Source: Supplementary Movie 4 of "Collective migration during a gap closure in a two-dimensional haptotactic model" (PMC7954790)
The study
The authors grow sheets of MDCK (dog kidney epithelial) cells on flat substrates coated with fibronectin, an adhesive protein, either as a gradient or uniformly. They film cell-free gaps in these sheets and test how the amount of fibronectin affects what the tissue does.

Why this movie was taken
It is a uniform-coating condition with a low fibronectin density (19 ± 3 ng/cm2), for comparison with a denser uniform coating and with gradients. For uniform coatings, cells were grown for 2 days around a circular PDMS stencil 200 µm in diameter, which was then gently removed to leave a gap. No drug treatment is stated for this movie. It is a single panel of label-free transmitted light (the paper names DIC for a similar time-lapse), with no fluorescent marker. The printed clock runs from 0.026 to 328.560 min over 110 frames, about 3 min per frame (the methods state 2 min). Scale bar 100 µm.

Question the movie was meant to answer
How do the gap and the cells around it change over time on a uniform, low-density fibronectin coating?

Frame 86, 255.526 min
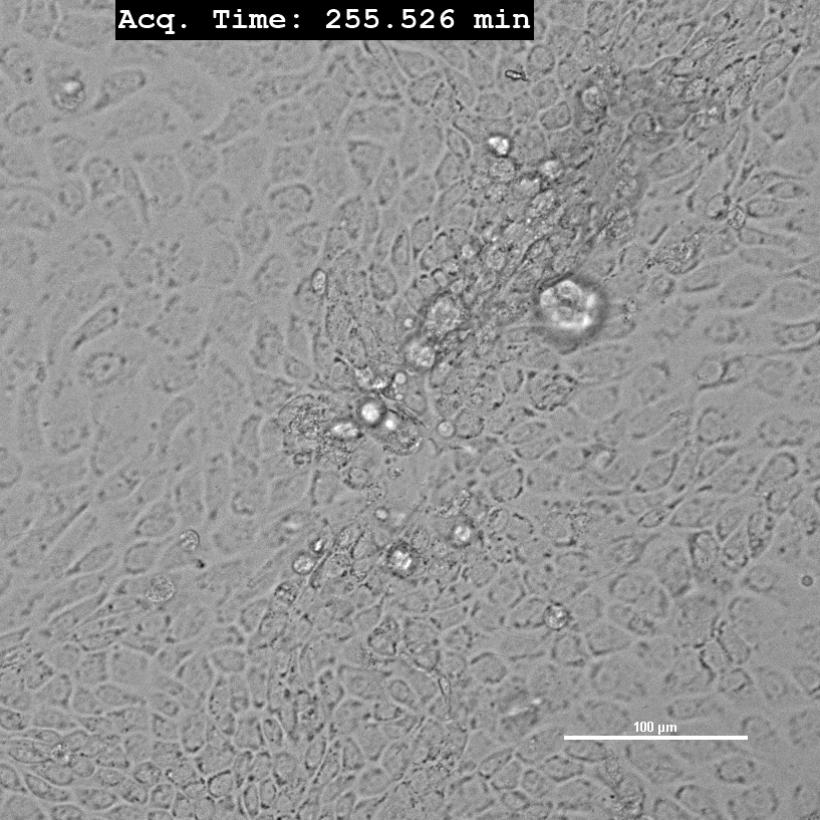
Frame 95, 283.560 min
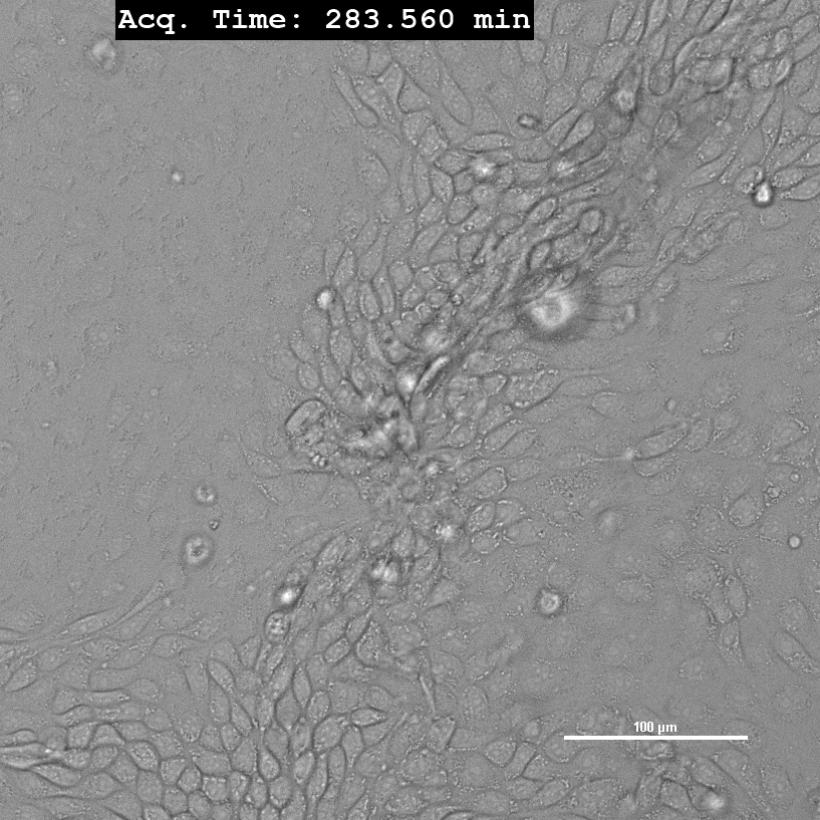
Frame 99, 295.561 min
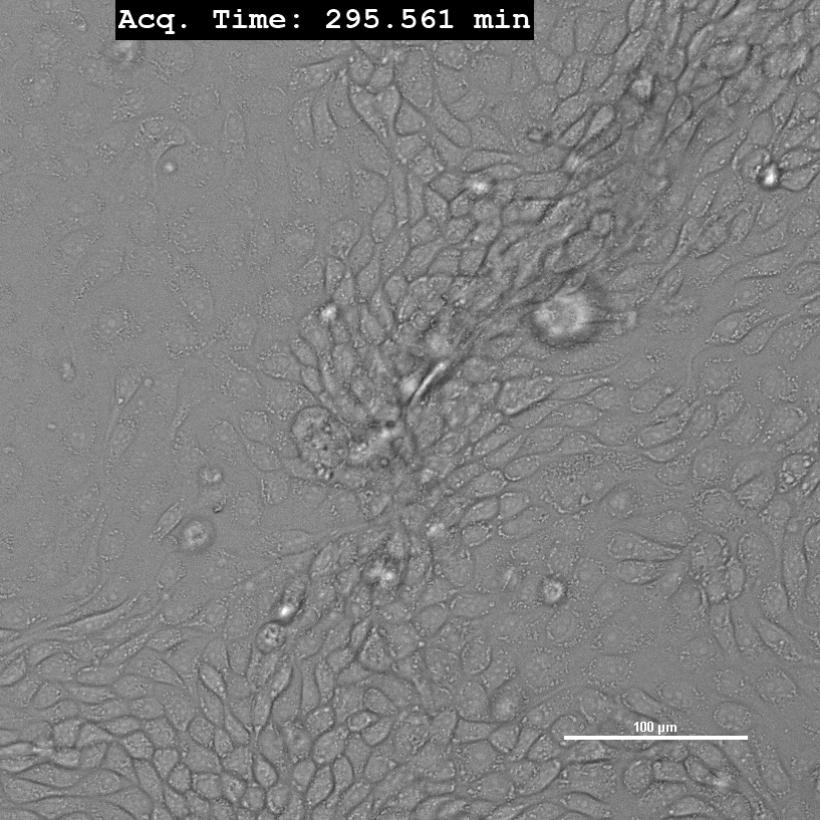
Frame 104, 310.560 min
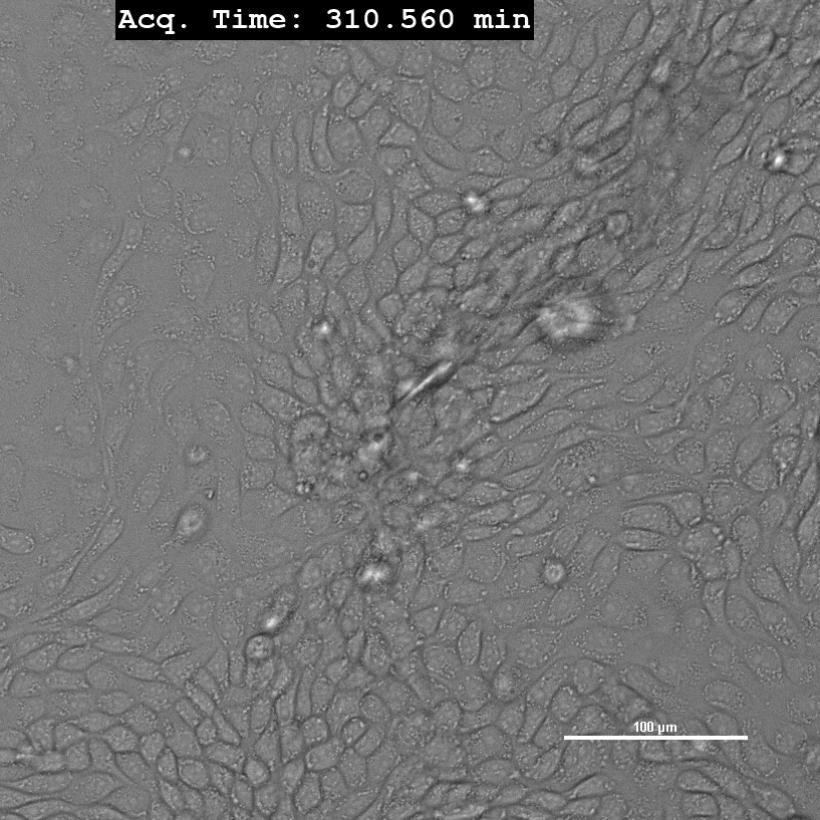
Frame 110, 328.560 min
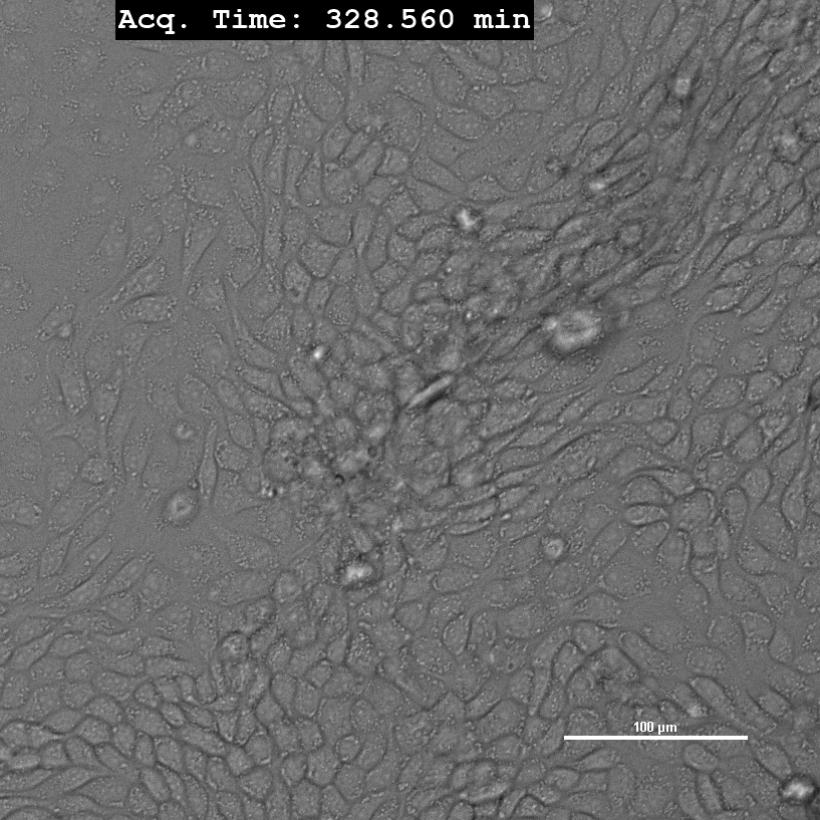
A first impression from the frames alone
After sealing, tissue converges across the seam while its lower-left part lengthens, resembling convergent extension. Seen: cells above the seam descend and a cell on the right rises, so tissue approaches the seam from two sides. Two bright rounded markers on the former lower rim keep about the same spacing from 240 to 281 min (roughly 52-55 µm), then separate to about 75-80 µm by 329 min as the outer one slides down and away. Inference: incoming tissue may be accommodated by flow along the seam as well as by piling up. Convergent extension by neighbour exchange is established in other epithelia. Whether cells exchange neighbours here is unknown, and the late identity of the outer marker is only probable.

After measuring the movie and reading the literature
Seam stretching overstated, probably by marker swap
In one movie of a sealed hole in a kidney-cell sheet, two bright bodies beside the scar do move apart, but the reported distance probably mixes two different bodies, the tissue around them lengthens about three times less along that line, and the clearest narrowing-and-lengthening lies elsewhere and began before the hole sealed.

Neighbour exchange, the test that convergent extension needs, could not be made: the movie has no junction marker and cells were not segmented. What follows concerns distances and tissue strain in one movie.

The first reader saw the lower-left seam lengthen while tissue converged on it. I tracked three bodies on that rim: an inner bright one (M0), an outer bright one (M1) and a round granular cell beyond it (M2). M1 fades at frames 106-108 while M2 stays conspicuous. M0-M1 is 52-54 µm around frames 90-94 and 65 µm at frame 106; M0-M2 ends at 79.5 µm. The reported 52-55 to 75-80 µm probably joins the start of one pair to the end of the other. This is inferred from matching numbers. The real gain is 25-30% and mostly reverses an earlier shortening.

Tissue around the markers (32-61 tracks) lengthens about 0.1 per hour along their line, against 0.25-0.31 for the markers; contraction across it is -0.10±0.07 in the narrowest corridor and near zero in wider ones. A synthetic control was recovered on 600 of 600 tracks. Two measurements cut opposite ways. The larger box dilates by 0.12±0.03 per hour, against convergence. But on the horizontal axis the narrow corridor strains by +0.17/-0.17, which favours a local narrowing-and-lengthening, though turned away from the marker line. I therefore call the interpretation partly supported, and convergent extension there not shown.

The upper seam strains more. In frames 70-90 it stretches about +0.3 and narrows about -0.4 per hour with little area change (182 and 207 of 225 tracks). The gap is open for most of that time, so sealing is not the trigger. Area is not conserved in two other windows: it shrinks in frames 60-70 and expands in frames 93-101. A symmetric closing hole predicts only a small part of the strain. Pressing flanks and a second small gap are my inference. Texture anisotropy there is steady, which does not test rearrangement.

Movie 1 compacts on both axes after closure. Movie 2 reaches at most +0.04/-0.04 per hour late on, about ten times weaker. Movie 3 has too few independent frames. So 0 of 2 testable movies repeat it; their coatings differ.

The paper's four figures and supplement text plot gap and cell areas, junctions and proliferation, with no seam deformation found; supplementary figure images were not seen. Extension-contraction beside closing gaps is already described in MEC1 sheets (PMC13404738). What remains is one small MDCK example of unknown cause.

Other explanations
1. Convergent extension of the lower-left seam after sealing (about 20%). For: narrow corridor +0.11/-0.10 on the marker line, +0.17/-0.17 on the horizontal, with opposite sign before sealing. Against: contraction across the marker line is 1.4 SD and shrinks with corridor width; the box dilates by 0.12±0.03/h; neighbour exchange is untested.
2. Markers only rolling over a static sheet (about 10%). For: M1-M2 spacing falls from 20.3 to 11.9 µm and markers outrun tissue. Against: the sheet itself lengthens.
3. Focus or stage artefact (about 5%). For: focus change at f90-93. Against: smooth separation through f94-106 in constant focus.
Upper seam only:
4. Passive radial sink from the closing gap. Predicts +0.04/-0.04 per h in f70-80 against +0.34/-0.43 observed, and +0.03/-0.03 in f60-70 against +0.08/-0.31. The sink was placed at (395,480), while the measured gap centre was about (414,422-456); the nearer centre would raise the prediction by roughly half, still well short. Opposed drift of flanks and the second small gap at upper right are the simplest account (inference, untested).
5. Cell elongation versus rearrangement there: texture anisotropy stays 0.31-0.35 in f92-110, compatible with rearrangement, not a test of it.

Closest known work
Nearest: PMC13404738 (opened, passages): PIV extension-contraction 'similar to convergent extension' during millimetre gap closure in MEC1 monolayers, by elongation and intercalation. Same: anisotropic, near-area-preserving strain beside a closing gap. Differs: other cells, larger gap; says that in small gaps the tissue-scale form has not been observed. Left as new: only one small MDCK gap with such strain in its upper seam, cause unknown.
PMC3994776 (opened, passages): Drosophila wounds, intercalation behind the edge like germband extension; junction-resolved, during closure.
PMC9276766 (opened, passages): colliding monolayers; flow becomes divergent after collision; tissue squeezed between two others streams along the line. Separate tissues, larger scale.
PMC4309897 (opened, passages): closure over non-adherent gaps; passages returned show no seam strain after closure.

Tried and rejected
Box-wise PIV agrees in sign for the upper seam but in the lower-left gives +0.21 per h near 129° in f93-101 and +0.19 at 158° in f102-109, dilating 0.15-0.17/h; not used for the claim because it pools vectors. Late flank strains not used (8 of 176 and 13 of 143 tracks kept). Movie 3 strains not used (frame differences mostly near zero with occasional jumps). Structure-tensor values are not compared across f90-92 because focus changes; in the lower-left, anisotropy falls from 0.28 to 0.14 in f94-110, so cells there are not becoming more aligned. Radial sink as sole cause of the upper-seam strain: rejected. Neighbour exchange: not attempted.

